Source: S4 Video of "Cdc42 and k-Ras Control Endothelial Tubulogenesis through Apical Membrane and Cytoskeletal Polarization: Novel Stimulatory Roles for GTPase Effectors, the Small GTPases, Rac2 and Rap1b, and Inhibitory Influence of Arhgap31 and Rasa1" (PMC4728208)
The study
The authors suspend human umbilical vein endothelial cells (HUVECs) as single cells in 3D collagen type I gels with defined growth factors (SCF, IL-3, SDF-1α and FGF-2) in serum-free medium. They use siRNAs to reduce individual small GTPases, their effectors or their inactivators (GTPase-activating proteins, GAPs), and test what each does in the making of tubes with an internal space (lumen).

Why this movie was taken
It is one of a set of real-time movies comparing control and siRNA-treated cells. Here the cells were treated with siRNA against Arhgap31, a GAP with specificity for Cdc42 and Rac. It is a single-panel, greyscale transmitted-light time-lapse (20X objective, inverted microscope) with no fluorescent marker, so cells lying above or below the focal plane look blurred. Filming covers a 72 h period; playback is 7.7 frames per second. The interval between images is not stated, and no clock or scale bar is visible in the frames supplied.

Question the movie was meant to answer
How do endothelial cells with reduced Arhgap31 behave in 3D collagen over 72 h, and does this differ from control siRNA-treated cells?

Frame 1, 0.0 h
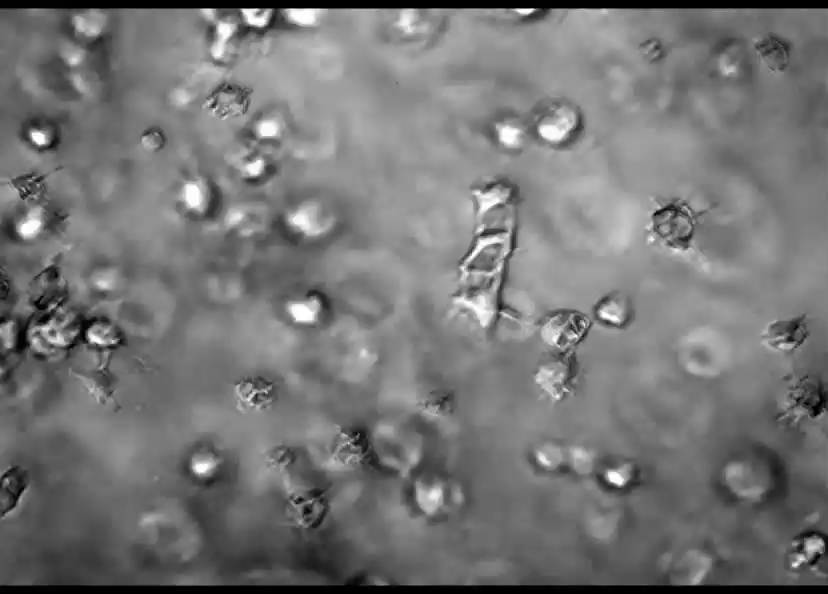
The endothelial cells here build tubes without any pre-existing vessel: suspended singly in collagen, they must grip the matrix, find neighbours and hollow out a shared space. Earlier work in such gels shows that integrin contact with collagen and active Cdc42 and Rac, acting through kinases such as Pak2 and Pak4, are needed for the formation and joining of fluid-filled vacuoles, while the membrane collagenase MT1-MMP carves tunnels in the matrix (PMC9441561). Arhgap31 speeds GTP hydrolysis on Cdc42 and Rac, so reducing it could keep them active longer. That is not certain: in VEGF-treated human endothelial cells its loss left basal active Rac1 unchanged and reduced sprouting (PMC4895392). The experiment asks whether this brake limits lumen formation; a control movie is needed to judge that.

The population is at an early and uneven stage. Many cells are still round and separate, while others push fine, spiky processes into the collagen, a sign of adhesion and matrix probing. A few are further on: one elongated structure near the centre contains clear compartments divided by thin partitions, probably vacuoles or young lumens, and a slender process links it toward a neighbour that also looks hollow. In the close-up, clustered cells have compartmented interiors, probably vacuoles. Some assembly has therefore probably preceded this frame, and without markers neither knockdown nor GTPase activity is visible.

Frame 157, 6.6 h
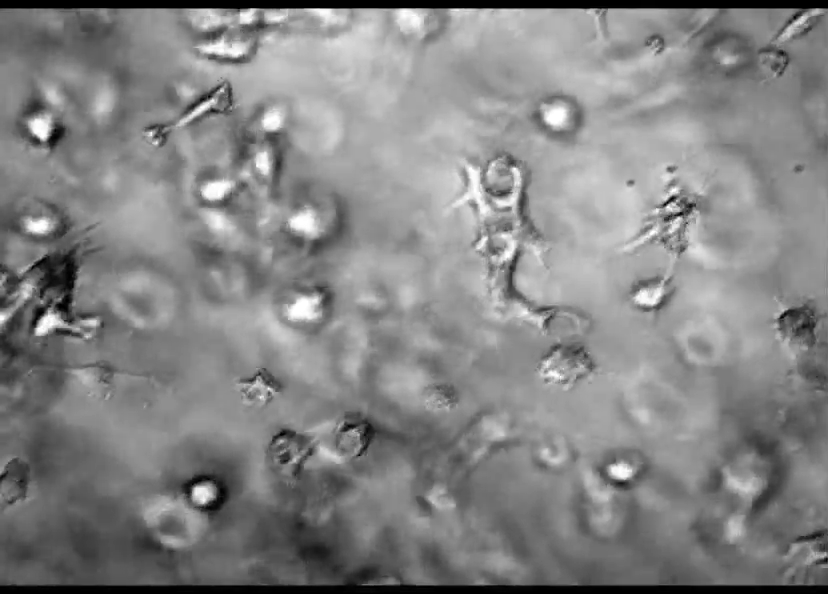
The cells move from probing the matrix singly to pulling into small multicellular cords, and the early protrusions prove reversible. Several spiky cells first smooth and round up over about 2 h, and the slender link from the central structure disappears; they then extend again from roughly 3 to 4 h. The central structure sends a foot toward its neighbours. The nearer neighbour is no longer separate by 4.4 h, so it has probably joined, although the foot retracts and regrows. Elsewhere, a bridge forms between a small round cell and a larger one, and a spiky cell contacts a round cell, which shifts toward it.

Clear compartments are also unstable: those in the central structure rearrange, and the larger bridged cell swells around one clear space, then narrows. Probably vacuoles fuse, empty or collapse before a lasting lumen exists. Such cycling fits Cdc42/Rac-driven actin and membrane remodelling, but without a control it cannot be assigned to Arhgap31 loss.

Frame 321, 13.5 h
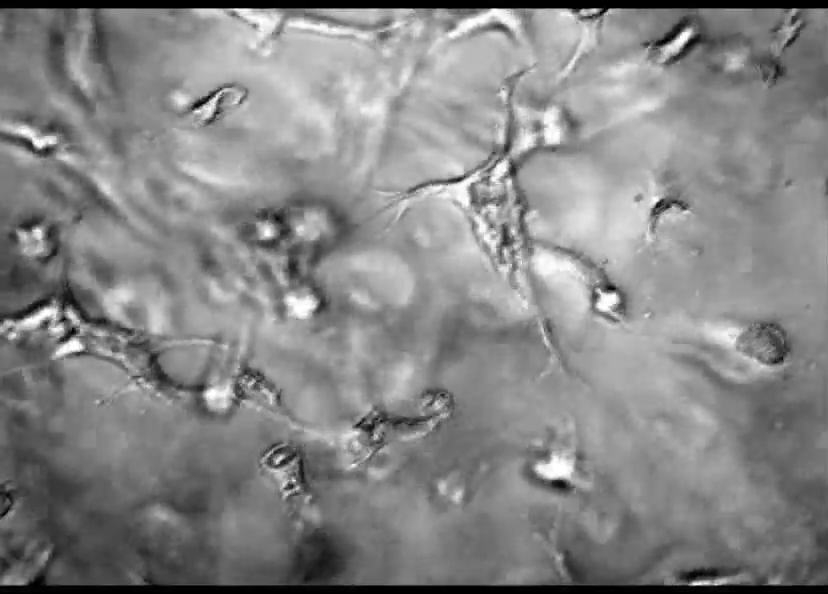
The cells now move from small groups to branched, multicellular cords, mostly after about 10 h. The central structure first sends fine side processes toward the neighbouring spiky-round pair. By 11.2 h one reaches this pair, and by 12.4 h it has become a thick arm. The structure also grows long tapering sprouts in several directions, while its two large round compartments give way to smaller ones in a narrower body. Probably the cells are spending membrane and cytoskeleton on invasion before stabilising a lumen.

The dark, spiky cluster elongates into a cord reaching toward nearby cells, and by 13.5 h a thin chain appears to run from it to the lower central cells. Partner choice is still flexible: a cell beside the central structure's foot rounds up, then re-extends away and meets another cell. The bridged pair stays joined until about 9.8 h, then shortens into one compact spindle by 10.8 h, as if its small member has merged along the larger cell or was drawn in by the bridge. Such exploratory protrusion fits active Cdc42/Rac, but control cells could do the same. No continuous lumen is evident yet.

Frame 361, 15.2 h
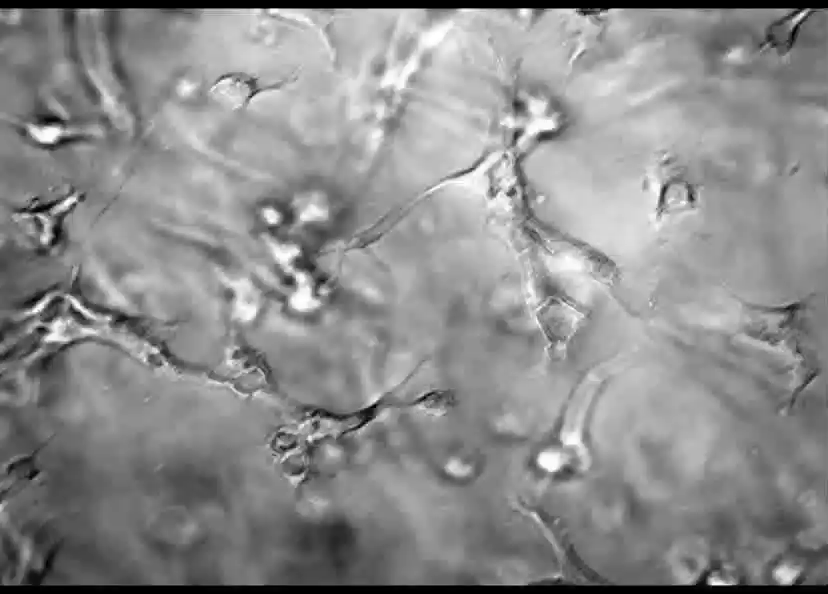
The cells now consolidate some contacts while pruning others, turning loose neighbours into a longer cord. The tentative chain from the spiky cluster to the lower central cells thickens into one apparently continuous strand by about 14.7 h. A compartmented cell below, separate at 13.5 h, meets it, so two short assemblies become one. Meanwhile, the cord withdraws the fine process arching over it by about 14.1 h, and its long upward thread thins later. Probably adhesion and cell-generated tension stabilise productive links, while others are dismantled.

The central structure narrows as its side sprout lengthens toward the blurred cluster, though contact is uncertain. Its lower sprout loses its thin tip and, late and quickly, broadens around a clear, polygonal area: perhaps a vacuole or local lumen, or a flattened membrane sheet. The rounded cell to its right spreads and sends out a process, so recruitment continues. Branching and cord assembly thus proceed after Arhgap31 siRNA, but whether faster than in controls remains unknown.

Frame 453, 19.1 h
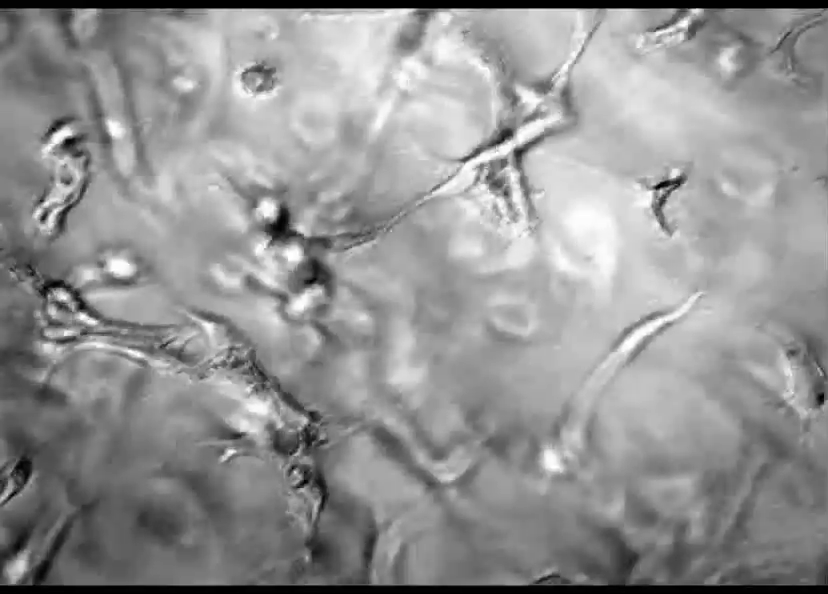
The cells now shift from extending the network to condensing it, trading long exploratory arms for thicker shared strands. In the lower cord, a cell lying along the strand reaches back and meets it by 17.2 h, enclosing a clear oval that shrinks by 18.5 h. Its origin suggests collagen trapped between two cell strands rather than a fused vacuole, though only a lumen marker could settle this. The cord thickens, withdraws its side arm and extends a downward tip.

The central structure changes its main axis. Its side sprout and a process from the blurred cluster are visibly separate at 15.8–16.5 h, then join by 17.2 h into a straight, thicker arm, while its lower sprouts retract mainly after 17.8 h. The polygonal area narrowed within about an hour, so it was not a lasting lumen. The lower elongated cell briefly approaches these sprouts, then is left with a free tip. Contractility probably straightens retained links. Retraction clearly still works after Arhgap31 siRNA.

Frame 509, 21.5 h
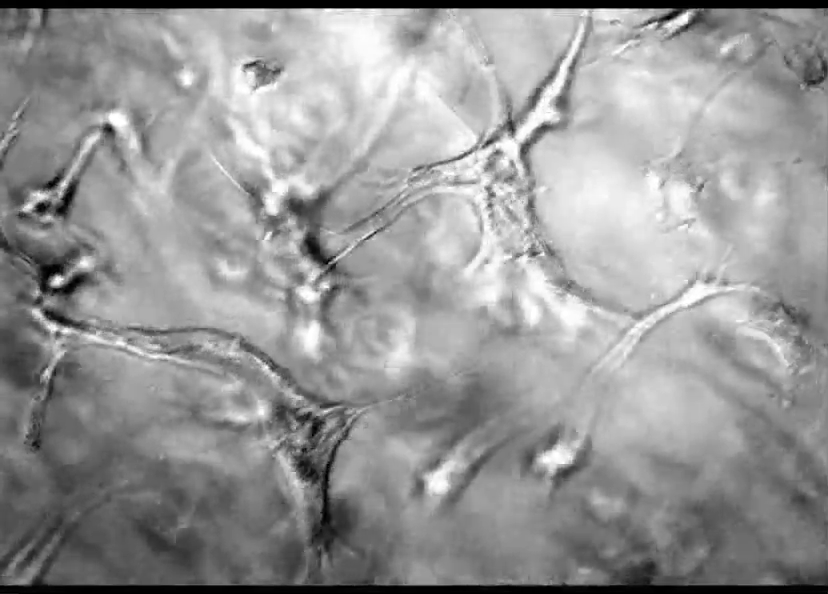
The cells now turn outward again and join separate assemblies into a wider network, so the lower sprouts' retraction was a pause rather than a lasting change of axis. The central structure sends out a tapered sprout, mostly between 19.5 and 20.3 h, which meets the side of the lower elongated cell by about 21.1 h. Its body then broadens into the sprout and looks granular and compartmented, probably because cytoplasm and vacuoles follow the leading tip. A bright bulge at its upper junction rounds and flattens within about an hour. The elongated cell grows a spiky tip that arches to its right-hand neighbour by 21.5 h, apparently extending the chain.

The arm to the blurred cluster separates into two strands; they could border a space, but more likely are two processes with collagen between them. The lower cord sends out a fine process, then thins it while its base widens into a triangular web, probably under tension. Protrusion and pruning coexist; no continuous lumen is demonstrable.

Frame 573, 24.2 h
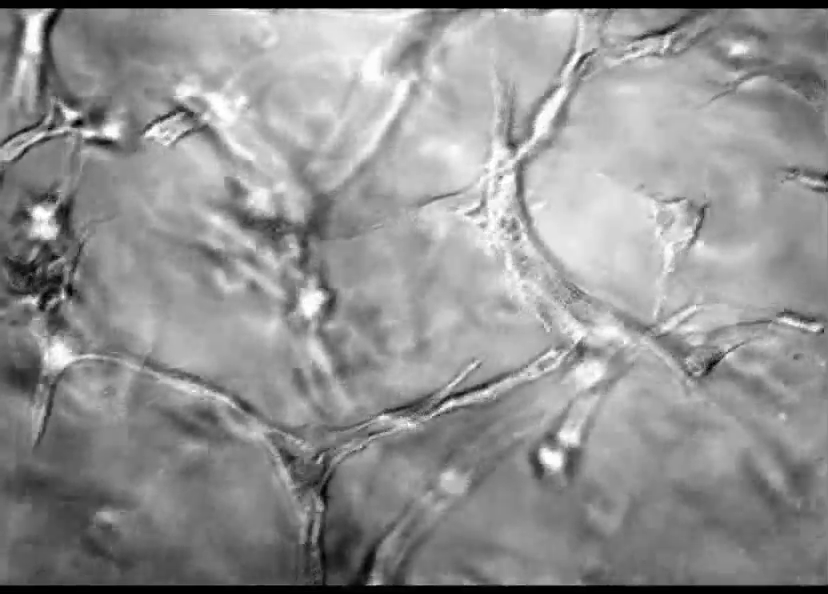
The cells now close gaps between assemblies, moving material into one new link while dismantling another. The lower cord's fine process, which I had read as thinning, thickens by 21.9 h, branches near its tip and meets the central structure, near the elongated cell, at about 23.7 h; by 24.2 h it is a robust arm. Meanwhile the cord's left arm slims to a single strand and its triangular web narrows, so cytoplasm or whole cells have probably shifted toward the new link.

The central structure loses the lower of its two strands to the blurred cluster by about 22.4 h, and the other thins to a thread, arguing against a lumen between them. Its body becomes a smoother, nearly parallel-sided band crossing the elongated cell. This could be an early tube or a flattened cord. A nearby isolated cell rounds up, then extends toward the chain. Network growth remains vigorous after Arhgap31 siRNA, with turnover intact.

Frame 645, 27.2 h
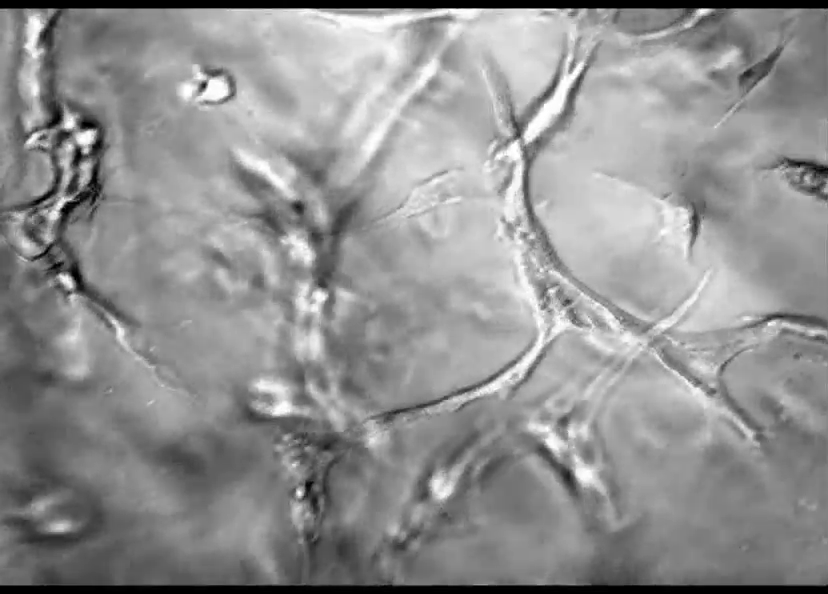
The network now breaks one of its long links and redistributes the cells, so earlier consolidation did not make that connection permanent. The left arm between the spiky cluster and lower cord swells locally, thins to a thread near the cluster at about 25.7 h, then recoils toward the cord. By 26.7 h a rounded body sits near the junction, probably the arm's cell pulled in by tension after its adhesion failed. The cluster sends a new tapered process into the gap, mainly after 25.7 h, while its own strands draw together.

The arm to the central structure survives, loses its side spur and gains a broad, ridged junction, more like a spread sheet than a proven lumen. The isolated cell loses its chainward process, rounds up by 25.7 h and re-extends another way. Below, a cell with a round end elongates and appears to join the neighbouring blurred cord. Arhgap31 siRNA thus leaves both detachment and renewed protrusion possible.

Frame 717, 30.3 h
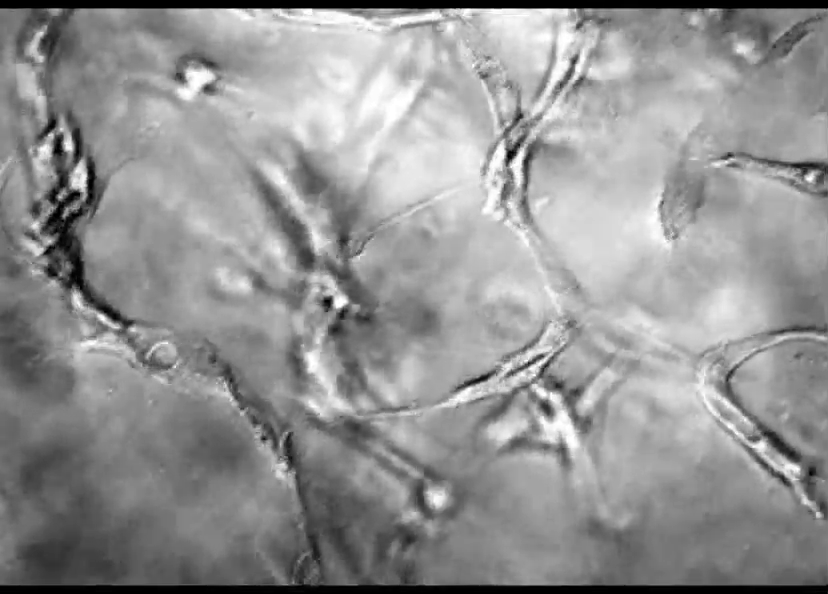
The cells now swap partners, rebuilding the broken link to the spiky cluster while loosening others. From about 27.5 h a very fine thread spans from the cluster's process to the rounded body beside the lower cord, but it parts at about 28.5 h, while the thicker part of the process shortens and then lengthens again. A cell of the lower cord puts out its own process from about 28.9 h, and the two are joined by about 29.4 h, so a lasting link needed protrusion from both sides. The strand then thickens quickly, and by 30.3 h holds a round clear compartment, probably a vacuole or local lumen.

Meanwhile a dense swelling, probably a cell body, travels along the arm toward the central structure. Its trailing end thins and appears to leave the lower cord at about 29.2–29.7 h, then a fine process extends back toward the blurred cluster's base. The cord thus serves as a migration track.

The central structure recruits a neighbouring pale cell by 27.7 h. Late on, its own body narrows sharply and its rightward connection becomes faint, so the band I considered a possible early tube was probably a flattened cord. Arhgap31 siRNA still permits rapid remodelling.

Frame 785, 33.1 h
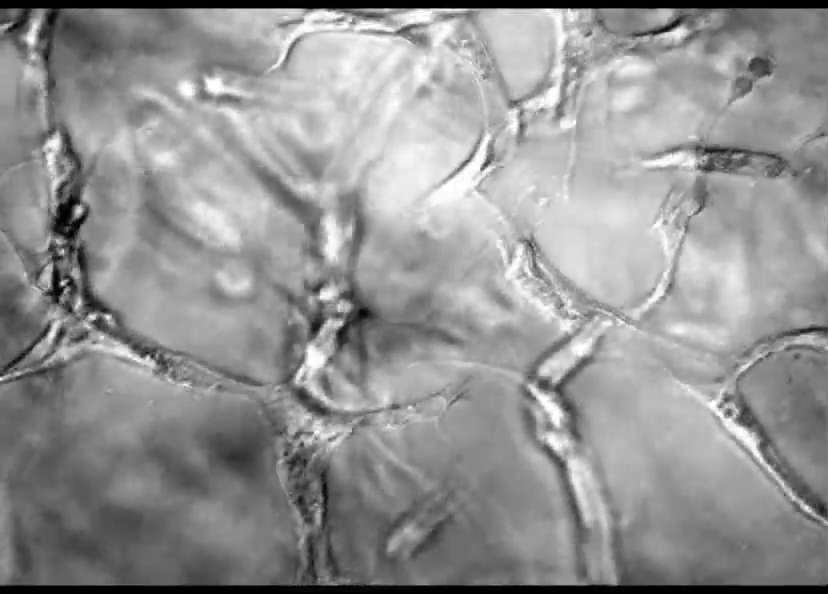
The cells now rewire the network by moving their bodies, and the gap closed at about 24 h opens again. The migrating cell I followed along the central arm reaches its far end; its trailing process thins to a thread by 31.2 h and is lost by 31.7 h. It appears to pack together with the cells below, and by 32.2 h they form a thick, kinked band. Meanwhile, the rebuilt strand from the spiky cluster becomes smooth and taut, meets the blurred cluster's base at about 31.7 h, and the junction spreads into a granular, multi-armed hub, probably shared by several cells. The hub and band then extend processes toward each other, but a junction is not yet clear.

The central structure narrows to a thread, then regains bulk lower down, while a formerly isolated flat cell elongates and joins its chain by about 31.7 h. The strand's round compartment vanished by 30.7 h, so it was probably a transient vacuole. The band's parallel edges could indicate a tube, but no lumen is proven.

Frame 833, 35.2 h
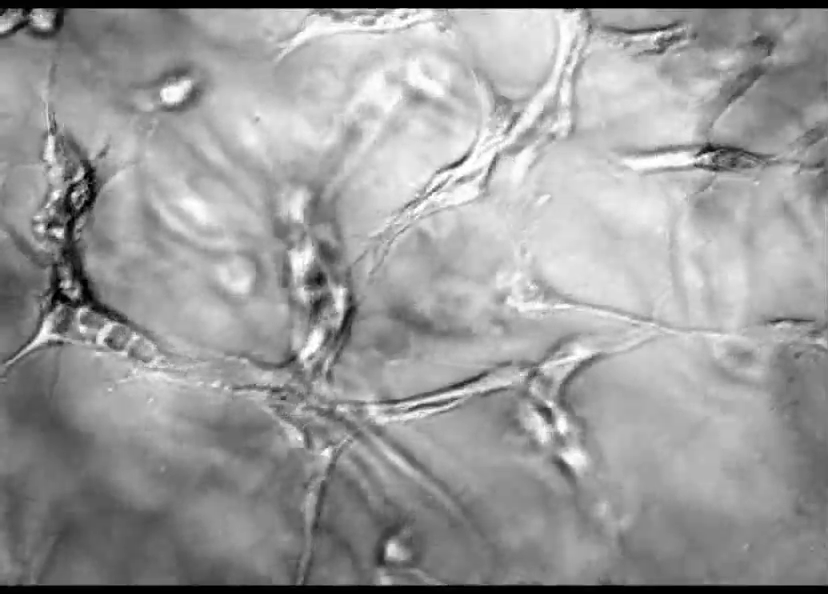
The cells now close the gap between hub and band, while vacuoles line up in the neighbouring strand. The hub's process reaches the band by about 33.8 h and thickens into a parallel-edged arm by 34.8 h. Meanwhile the hub's downward leg slims to a thread and the band's lower leg shortens or leaves focus, so cell material has probably shifted into the new arm.

Beside the spiky cluster, the strand forms one clear oval at 33.8 h, several small compartments by 34.5 h, one large oval at 34.6–34.7 h, and a row separated by thin partitions at 35.2 h. Vacuoles are therefore regrouping within minutes, and the change from small compartments to one large oval could be fusion, a process known to depend on Cdc42 and Rac. It could also be a different focal plane through the same set, and the large space did not stay open. This is the best candidate yet for vacuoles building a lumen.

The central structure's link to the chain thins and breaks at about 34.8 h, leaving a frayed stump, as its other end extends toward the blurred cluster. The arm to the upper horizontal cell is also lost. Pruning thus persists after Arhgap31 siRNA.

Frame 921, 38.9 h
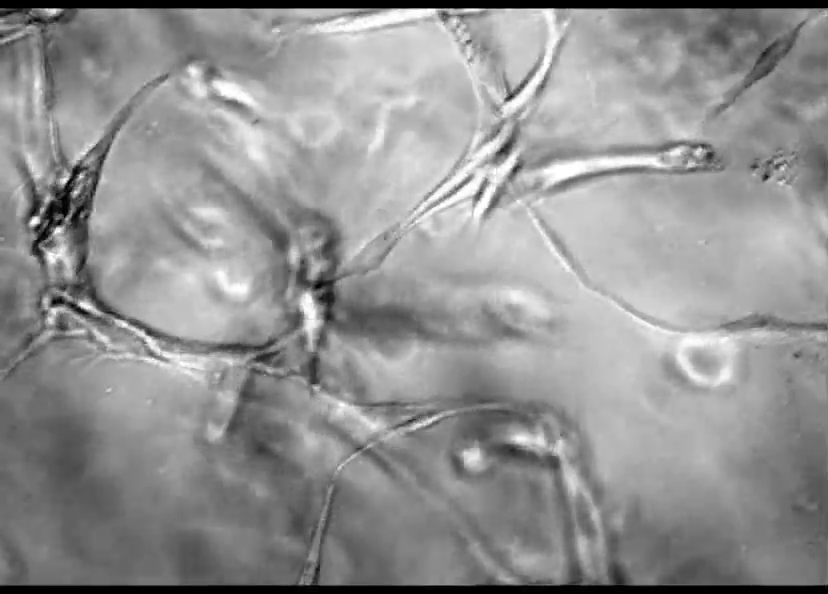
The cells now recruit outlying neighbours and stretch the links between assemblies, while the vacuole row merges and then fails to become a lasting lumen. A partition in the row fades at about 35.2 h, leaving fewer, larger ovals by 35.5 h; the largest becomes about 1.7 times longer than a member of the row. This is what vacuole fusion would look like. The ovals then shrink from 35.7 h and are gone by about 36.0 h. Small ones return at about 37.0 h, but by 38.9 h the strand is drawn into separate cords around a clear gap, more likely collagen than lumen. Joining therefore seems possible here; holding the joined space open does not follow.

The central structure and the frayed chain cell rejoin by about 36.4 h, then their bridge thins to a thread, probably under tension. The upper horizontal cell extends toward the same structure, appears to join by 37.6–38.2 h, and shortens at its rear, leaving granular material: shed fragments or a dying neighbour. The spiky cluster compacts, and its new arm meets the formerly isolated cell by 38.9 h.

The band loses its chainward stump and lengthens downward as the hub slims and their shared arm thins. Cells treated with Arhgap31 siRNA still form vacuoles and links; keeping a lumen is not yet demonstrated.

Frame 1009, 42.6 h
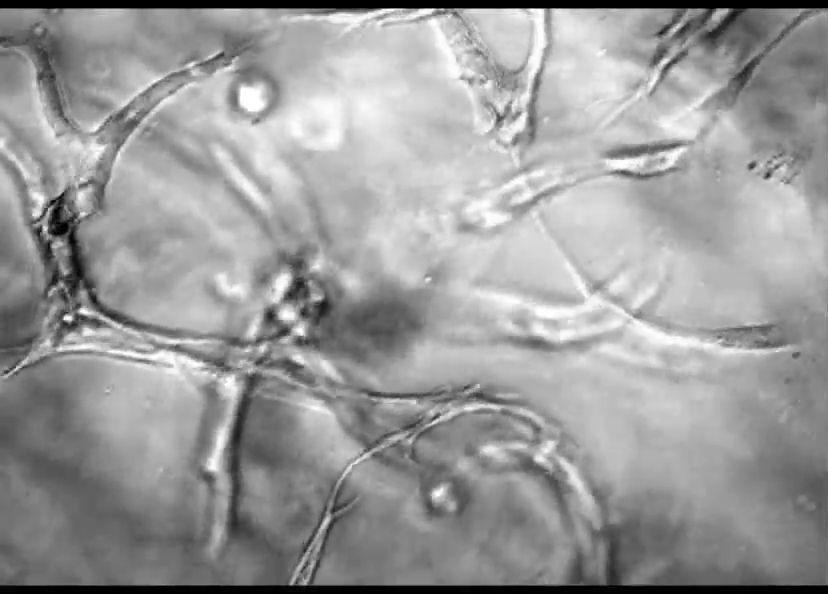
The cells now reinforce the route from spiky cluster through hub to band, while the central structure withdraws from it. The central structure's arm to the blurred cluster thins to a stump by 39.5 h and is lost by about 40.1 h; its body then shortens upward, as expected when contraction outlasts adhesion. The upper horizontal cell separates from it, extends leftward and, late and quickly, turns its blunt rear into a taper toward the upper-right cell, so partners and polarity remain changeable.

The spiky cluster's upper arms merge into a smooth, web-like fork. The contact made by 38.9 h was brief: that neighbour detaches and becomes a bright sphere by 40.7 h, perhaps through lost adhesion, division or death. The band's rounded tip is left on a thread, while the hub strand sends a long sprout downward.

Clear outlines in this strand at 40.1 h give way to layered cords, so stable lumen formation after Arhgap31 siRNA remains unproven.

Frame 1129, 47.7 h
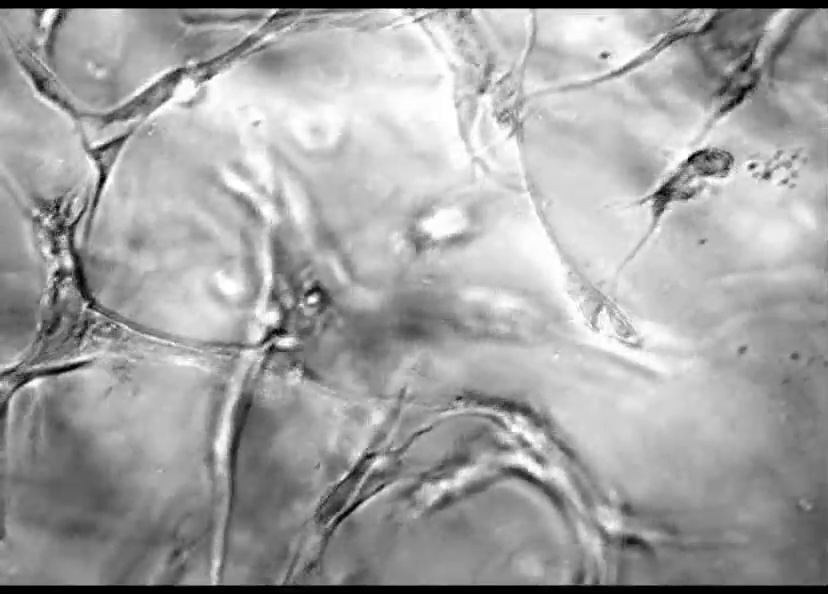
The cells now trade the hub–band route for a new axis, while detached neighbours return to the network. A round cell below the hub joins a second strand to the band at 43.4 h, but this breaks by about 45 h, and the original arm becomes a thread. Meanwhile the hub's downward sprout lengthens; from about 46 h an upward process meets the blurred structure above, forming a straight line, probably aligned by tension. The paired cords from the spiky cluster thin strongly, so the reinforcement I described at 42.6 h was temporary.

The bright sphere elongates at 44.3 h and lies against the cluster's arm by 46.0 h, favouring re-adhesion over death. The upper horizontal cell parts at about 43.0 h, so it was probably two cells end to end. Its blurred half stays elongated and rounds up only near 46 h. Its sharper half rounds beside the granular material by 43.4 h; a flat body joined to it stretches toward the chain cell at 43.7–45 h, pulls back by 45.6 h and, now darker, re-extends from about 47 h. The chain cell retracts its far tip after 46.0 h. The central structure regains an arm toward the upper-right cells.

Motility persists after Arhgap31 siRNA; no stable lumen is evident.

